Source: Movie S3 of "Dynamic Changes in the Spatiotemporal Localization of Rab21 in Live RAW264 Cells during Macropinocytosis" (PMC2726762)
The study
The authors film fluorescently tagged Rab21, a small GTPase of membrane trafficking, in live RAW264 mouse macrophages. They compare it with other membrane markers during macropinocytosis, the bulk uptake of fluid in which cell-surface ruffles can form cups that close into large vacuoles (macropinosomes).

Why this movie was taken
To compare Rab21 with the phosphoinositide PI(4,5)P2 in the same cell. The cells were serum-starved, then stimulated with M-CSF to enhance macropinocytosis. Left panel: phase contrast. Right panel: merged widefield fluorescence of the same field, with GFP-Rab21 (wild type) in green and CFP-PLC-PH, a probe that binds PI(4,5)P2, in red. Images were taken every 10 s; some movie frames are repeats, so one movie frame is not always one time step. No clock or scale bar is visible in the first and last frames. The authors added text labels and arrows to some frames.

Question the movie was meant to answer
Where and when are Rab21 and the PI(4,5)P2 probe seen, relative to each other and to the ruffles and macropinosomes, as macropinocytosis proceeds?

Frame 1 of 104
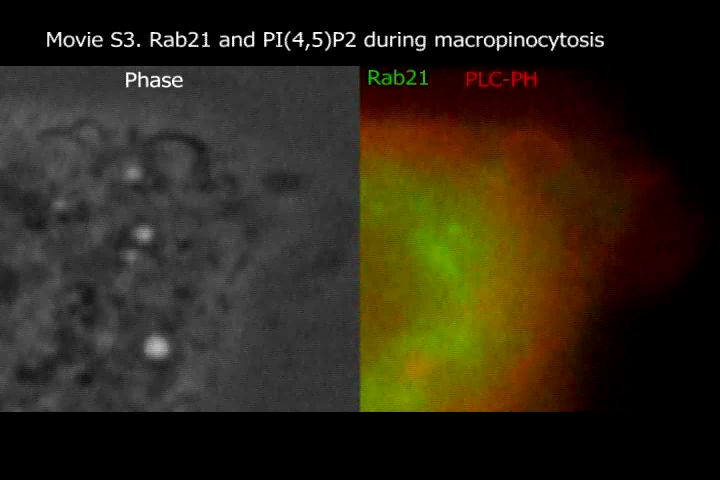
This macrophage is at work drinking its surroundings. M-CSF receptor signalling drives actin to push the plasma membrane up into ruffles, and some of these curl into cups that close and pinch off as fluid-filled macropinosomes. PI(4,5)P2 marks the plasma membrane and helps organise cortical actin. In other macrophage studies it rises in ruffles and cups, then is lost around closure as lipases, kinases and phosphatases convert it. Rab21 belongs to the early endocytic system, so following both in one cell asks whether the vacuole gains Rab21 as it loses its surface lipid identity, or whether the two overlap.

The cell is already ruffling: phase contrast shows dark curved folds along its margin, one bent into a wide arc that may be a cup, though one frame cannot show whether it is open or closed. The PLC-PH probe dominates the periphery, faintly traces this arc, and extends alone into a thin outer lamella. Rab21 is concentrated in the cell interior, probably on endosomal membranes plus a cytosolic pool, and no distinct Rab21 ring is evident. Widefield signal also scales with cell thickness, so the relative enrichment matters more than brightness. The phase-bright round bodies inside may be earlier macropinosomes or other refractile inclusions.

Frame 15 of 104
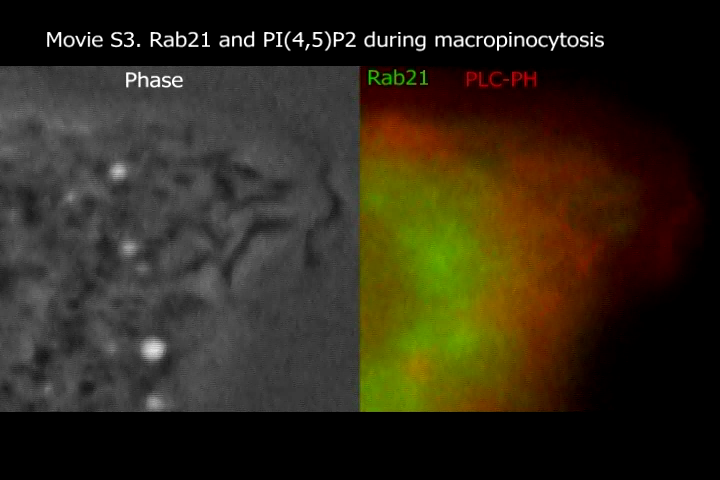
The macrophage has moved its ruffling from the upper margin to the protruding lamella, over roughly half a minute allowing for repeated frames. The wide arc I flagged as a possible cup flattened within about one time step and left no obvious vacuole, so it was probably a ruffle that fell back, although closure out of focus cannot be excluded. Folds then appeared at the base of the lamella, lengthened and branched, and a sinuous ridge now runs near its outer edge. Actin assembly downstream of the M-CSF receptor is probably lifting this membrane, while older ruffles lose support.

The PLC-PH probe extends throughout this active lamella and is slightly stronger near its edge, consistent with PI(4,5)P2-containing membrane folding there. Rab21 stays mostly interior, with a faint patch reaching the lamella's base but no ring or line along the folds. So far, ruffling proceeds without visible Rab21 recruitment. The phase-bright bodies persist with only small movements, so they are not products of these new ruffles.

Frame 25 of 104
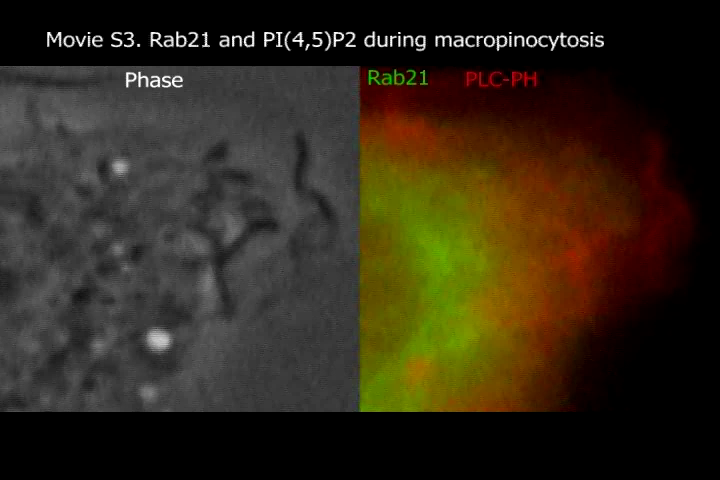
The macrophage is consolidating its scattered folds into fewer, firmer ruffles, an arrangement that could precede a cup. Within about one time step, the folds at the lamella base joined into a Y-shaped ridge that has persisted into the next, while the sinuous outer ridge straightened and lost its lower end. A new long ridge also rose at the upper margin, so ruffling there has resumed.

The PLC-PH probe brightened along the Y and then near the outer ridge. This fits PI(4,5)P2-bearing membrane stacking up in folds, possibly with local lipid enrichment, though folding alone would raise widefield signal.

Rab21 draws no matching lines. Its faint patch persists between the Y and the outer ridge, in a zone where the probe was relatively weak but now looks more even. The patch could be early Rab21 on membrane enclosed by the ruffles, or simply thicker cytoplasm. No closed vacuole is evident there, so I would not yet call it recruitment to a macropinosome.

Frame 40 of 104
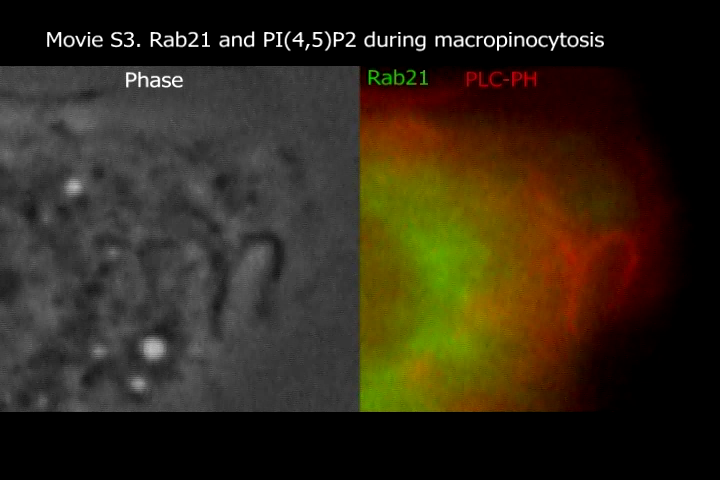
The macrophage is curling one arm of the Y-shaped ruffle into what looks like a forming macropinocytic cup. Over about three time steps, the outer arm arched and then bent back toward the cell margin as a hook. It now faces the Y's stem across a narrow pocket, with no ridge visible across the lower end. Uneven actin assembly and contraction along the fold probably drive the bending. Meanwhile the outer ridge shrank and faded, so ruffling is concentrating here rather than spreading.

The PLC-PH probe now outlines both the stem and the hook, much more sharply than it did the Y. PI(4,5)P2 therefore persists in the cup walls, although upright, stacked membrane alone could account for some of the gain.

Rab21 still draws no line on these walls. Its faint patch remains beside the hook, in lamella where the probe is again relatively weak. The patch's contrast with the probe makes an early Rab21-bearing compartment more plausible, but I see no clear vacuole boundary there.

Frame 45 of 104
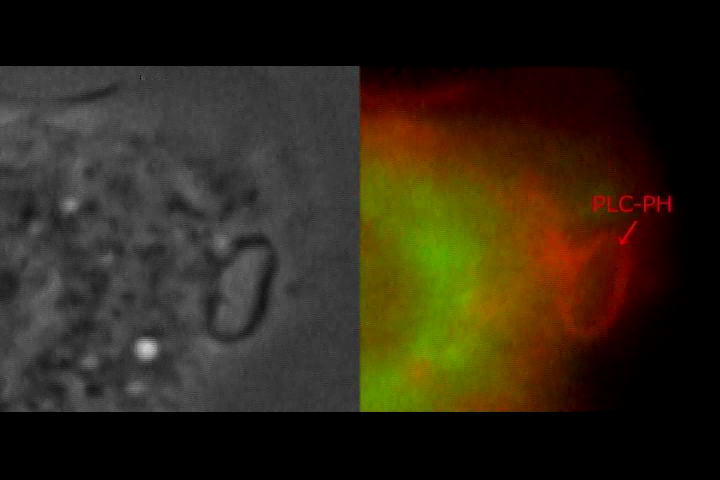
The macrophage has joined the hook and the stem of the ruffle into one continuous loop, so the open fold is now a circular ruffle, the wall of a macropinocytic cup. The lower gap closed within a single 10 s step, and phase contrast shows an unbroken dark oval around a pocket of what is probably medium. Continued actin assembly probably extended the two arms until they met. Other macrophage work separates this lateral ruffle closure from the later sealing of the cup's top [PMC4310286]. A view from above cannot show whether that second step has happened.

The PLC-PH probe follows the whole loop, including the newly joined lower end, so PI(4,5)P2 remains in the wall through this step. It is strongest at the inner corner where the ruffles meet, perhaps because membrane is piled up there.

Rab21 still forms no ring on the loop. Its faint patch lies outside this loop, so it does not mark this pocket, whatever its identity.

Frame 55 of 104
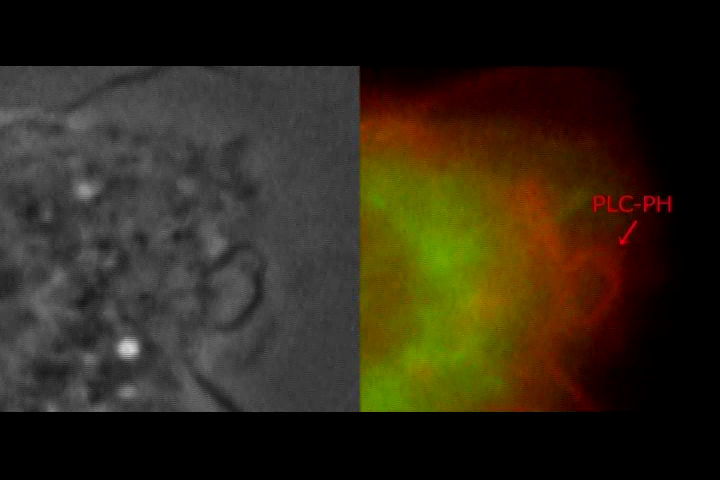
The macrophage is tightening its circular ruffle, probably bringing the cup toward sealing or just past it. Over two time steps, the long oval first narrowed slightly, then shortened and rounded, and its dark wall became thinner and paler, especially on the cell-body side. Actomyosin contraction around the rim could draw the opening inward while the upright wall loses height. A newly sealed vacuole rounding up and sinking would look similar from above, so closure remains unproven.

The PLC-PH probe still rings the smaller pocket but more faintly, with the drop falling in the second step, and the bright inner corner has dispersed. This could be the start of PI(4,5)P2 loss, though a lower wall with less stacked membrane would also dim the signal. Rab21 still forms no ring here. Instead, its diffuse patch outside the loop has drawn into a slender oblique streak running through the neighbouring lamella, with no matching PLC-PH line. That shape suits an elongated endosome or tubule better than thick cytoplasm, though its identity is a guess.

M-CSF-stimulated ruffling continues elsewhere: a new fold carrying the probe has risen at the lower margin, and the upper ridge has lengthened.

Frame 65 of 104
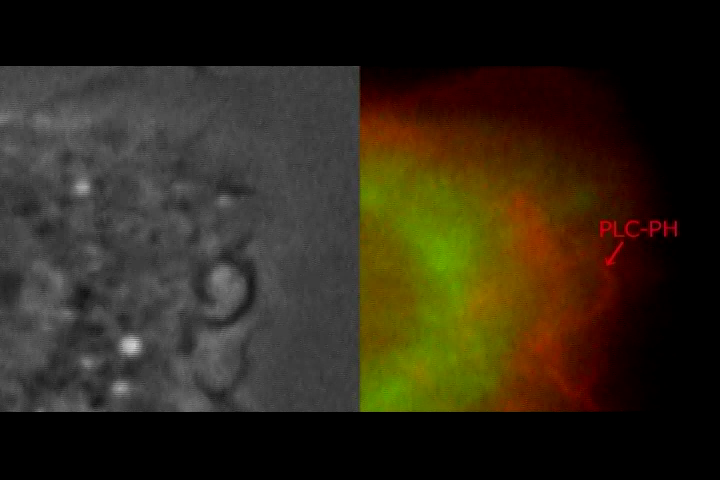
The macrophage is coiling and constricting its cup, probably close to sealing it. Over about two time steps, the cell-body end of the ruffle curled into the pocket, turning the oval into a spiral. The pocket then shrank and became rounder and phase-brighter, as fluid held inside a steep wall would. Contraction and continued actin growth at the rim could both do this. The dark outer wall remains thick, so the ruffle has not simply collapsed. The spiral suggests overlapping edges, so the loop I called joined may not have fused all round.

The PLC-PH probe has faded from a ring to an arc on the outer wall. PI(4,5)P2 may be falling on the cell-body side first, though thicker cytoplasm there could mask it. Rab21 shows no ring on this pocket. Its patch has become more compact and now roughly matches a small phase-bright body beside a neighbouring fold, possibly a separate small macropinosome.

Below, the newer fold has bent around a second pocket, while the upper ridge has faded.

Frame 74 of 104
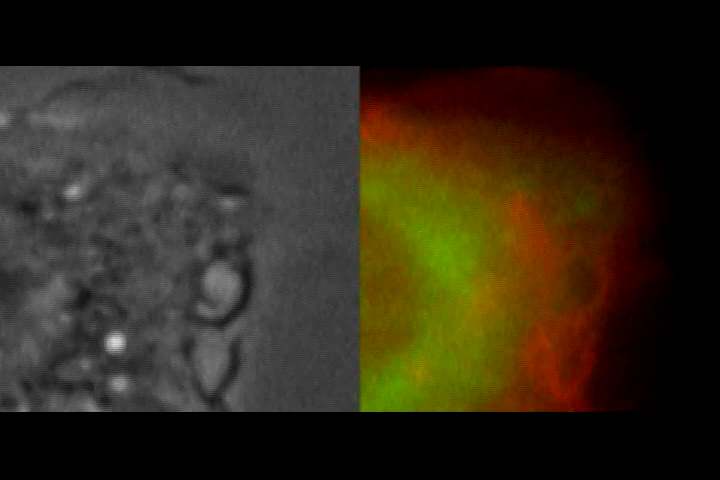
The macrophage now holds a better-defined pocket of fluid, probably a macropinosome at or just past sealing. Within one time step its contents became smooth and more phase-bright, and a matching void appeared in both fluorescence signals, as expected where fluid displaces labelled cytoplasm. An open, deep cup would exclude cytoplasm too, and a pale crescent of the old spiral persists at its lower cell-body side, so complete sealing remains unproven.

The PLC-PH probe keeps a line on the outer side, where the surface ruffle and pocket wall cannot be separated, and along the wall facing the neighbouring pocket. This line did not dim further during the step, so PI(4,5)P2 persists at least in the adjoining membrane. The cell-body side lacks a distinct rim, consistent with PI(4,5)P2 loss there. Rab21 forms no clear ring on this pocket, at most a marginal excess around part of it. Its separate spot persists beside the small phase-bright body and is now compact and round.

The neighbouring pocket offers an internal comparison: its ruffles have drawn into a teardrop-shaped cup whose walls carry strong PLC-PH signal, consistent with an earlier stage. A fresh ridge has also risen at the upper margin.

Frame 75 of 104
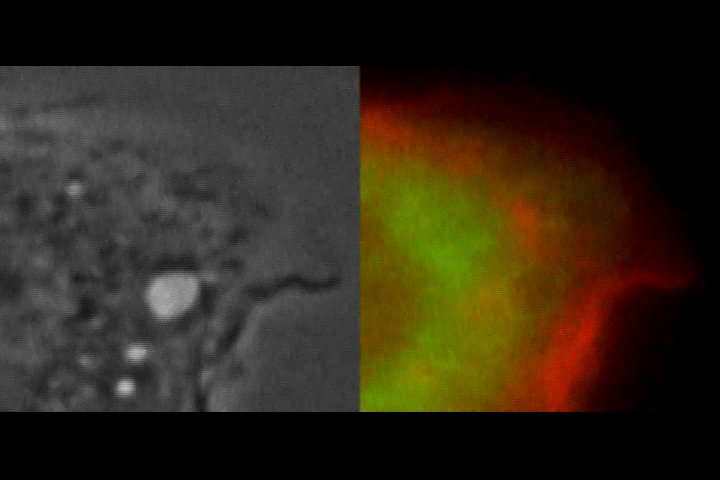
The macrophage has probably sealed its cup and carried the macropinosome inward, where its membrane already bears Rab21. The pocket I was following is most likely the large, smooth, very phase-bright vacuole now deeper in the cytoplasm, free of its dark ruffle wall and only slightly larger in outline. Closed, fluid-filled vacuoles look like this. The margin and several inclusions changed together far more than in a usual step, so time was probably skipped. The sealing itself was not seen, and the vacuole could instead descend from the neighbouring teardrop cup, which is also gone.

Rab21 outlines most of the vacuole: its signal is higher at the border than both in the fluid void and in the cytoplasm just outside, as membrane recruitment predicts and displaced cytoplasm alone would not. The PLC-PH probe has no such rim, consistent with PI(4,5)P2 having left this membrane. Rab21 was not detectable as a ring on the pocket a few steps earlier, so the exchange probably fell mainly within the missing interval. The separate Rab21 spot and its small phase-bright body are no longer recognisable.

At the lower margin, a new long ruffle carries strong PLC-PH signal and little Rab21, so PI(4,5)P2 remains with surface folds as M-CSF-stimulated ruffling continues.

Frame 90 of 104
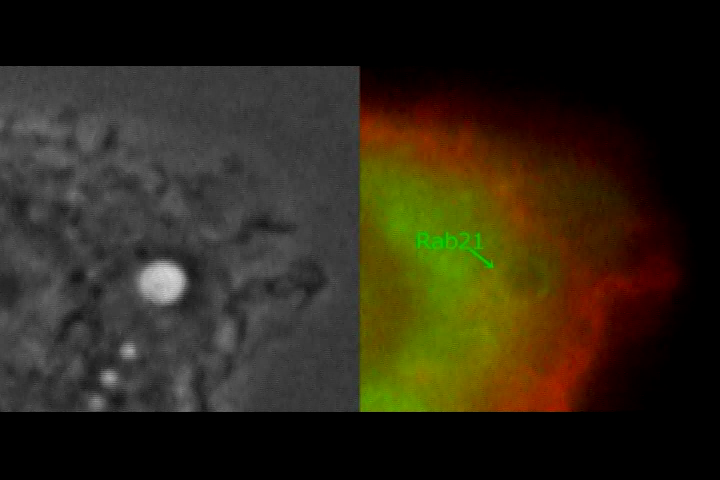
The macrophage now holds a sealed macropinosome that seems to be maturing. The vacuole relaxed from a pear shape to a near sphere, mostly within the first 10 s step, then stayed round, lost some of its outline area and shifted a little inward over three steps. Rounding fits a closed membrane freed from the ruffle's actin and pulled smooth by its own tension. The smaller outline could reflect fluid or membrane loss, but a flattened vacuole growing taller as it rounds would also look smaller from above.

Rab21 stayed around the vacuole throughout, and its ring became more complete and better separated from the cytoplasm on the outer side. The authors' arrow marks it as Rab21. The signal peaks at the border rather than rising evenly into the cytoplasm, so Rab21 is probably held on the membrane and somewhat more of it may have gathered there, though the vacuole's rounding also sharpens the ring. No PLC-PH rim appears, so Rab21 is seen here after detectable PI(4,5)P2 has gone.

At the lower margin, the long ruffle broke into shorter, broader folds and its PLC-PH signal weakened, probably as the stacked membrane collapsed without making an obvious new vacuole.

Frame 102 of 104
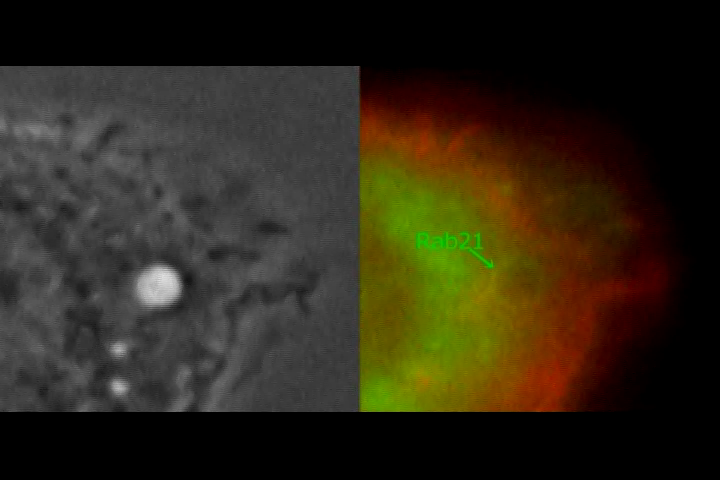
The macropinosome has reached a quieter stage, with its sealed membrane stable and probably maturing. Over two time steps it stayed nearly spherical, drifted slightly along with the small phase-bright bodies nearby, and lost only a few percent more of its outline, so any shrinkage is now slow.

Rab21 still formed a clear ring around the fluid-filled void in the first step, then its contrast fell by roughly a third in the second, leaving a weaker but detectable ring. The perinuclear Rab21 signal did not dim, which argues against bleaching, and the vacuole stayed sharp in phase contrast. Some Rab21 may therefore be leaving, in line with its transient stay on macropinosomes in other work [PMC4179697], but a single step cannot establish release, and a small fluorescence focus shift remains possible. No PLC-PH rim returned, so the vacuole remains without detectable PI(4,5)P2.

The plasma membrane is still ruffling. The distal ridges thinned and broke into short pieces, while an oblique fold at the upper margin now carries a distinct PLC-PH line without matching Rab21. Within one cell, then, PI(4,5)P2 marks surface folds while Rab21 marks the internalised vacuole. Because closure was skipped, any brief overlap between them cannot be excluded.

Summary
M-CSF signalling keeps this macrophage's surface ruffling, probably through actin assembly, and some ruffles curl into cups that enclose fluid. No clock is visible, but a new image appears about every five movie frames, so each such step is 10 s.

Over roughly the first 50 s (frames 1–25), an early arc flattened and folds in the lamella joined into a Y-shaped ruffle. In 30 s (25–40), one arm bent into a hook; one 10 s step later (45) it formed a loop carrying PLC-PH. Over the next 50 s (45–74), the loop shortened, coiled and tightened around a round, phase-bright pocket as its PLC-PH signal was lost from the cell-body side, leaving an arc.

An apparent time skip at frame 75 hides the sealing. Afterwards a large vacuole, probably that pocket internalised, rounded up within about 10 s and stayed nearly spherical for the remaining 40 s (80–102). It carried a Rab21 ring from its first appearance and no PLC-PH rim. Surface ruffling continued throughout.

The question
The movie answers this partly. The PLC-PH probe lies on surface ruffles and cup walls (frames 40, 45, 55), dims as the cup constricts but persists on its outer wall (65, 74), and forms no rim on the internal vacuole (75–102). Rab21 forms no clear line on the ruffles and no clear ring on the cup, with at most a marginal excess at frame 74. It already rings the vacuole at frame 75, is clearest at 90–99 and weakens at 100–102. The order is therefore PI(4,5)P2 first, Rab21 later. The skip at 74–75 hides closure and most of the handover, so the movie cannot time it, exclude brief overlap or prove that cup and vacuole are the same compartment. The order fits other work, where Rab21 arrives after PI(3,4,5)P3 falls and about a minute after Rab5 [PMC4179697].

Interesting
1. The cup forms by one ruffle arm hooking, then coiling into a spiral (frames 40–65). Cups may therefore close by overlapping edges rather than simple rim constriction. I am fairly confident of the shape, less of the mechanism. Fast 3D imaging of membrane and actin, with and without myosin II inhibition, would test it.

2. PLC-PH fades from the cell-body side of the cup while the outer wall keeps most of its signal (frames 55–74), so PI(4,5)P2 may be lost asymmetrically. The difference is measurable, but my confidence in the cause is low, because cytoplasm thickness and the adjoining surface ruffle could produce it. Confocal ratio imaging against a neutral membrane marker, with phospholipase C or PI 3-kinase inhibitors, would test it.

3. A diffuse Rab21 patch beside the cup draws into a streak (frame 55), then compacts at a small phase-bright body (65–74). It could be a separate endosome or small macropinosome carrying Rab21 while its neighbour still carries PI(4,5)P2, suggesting that each compartment matures on its own schedule. My confidence is moderate that it is a discrete structure and low on what it is. Pulsed fluid-phase dextran with confocal Rab21 imaging would test it.

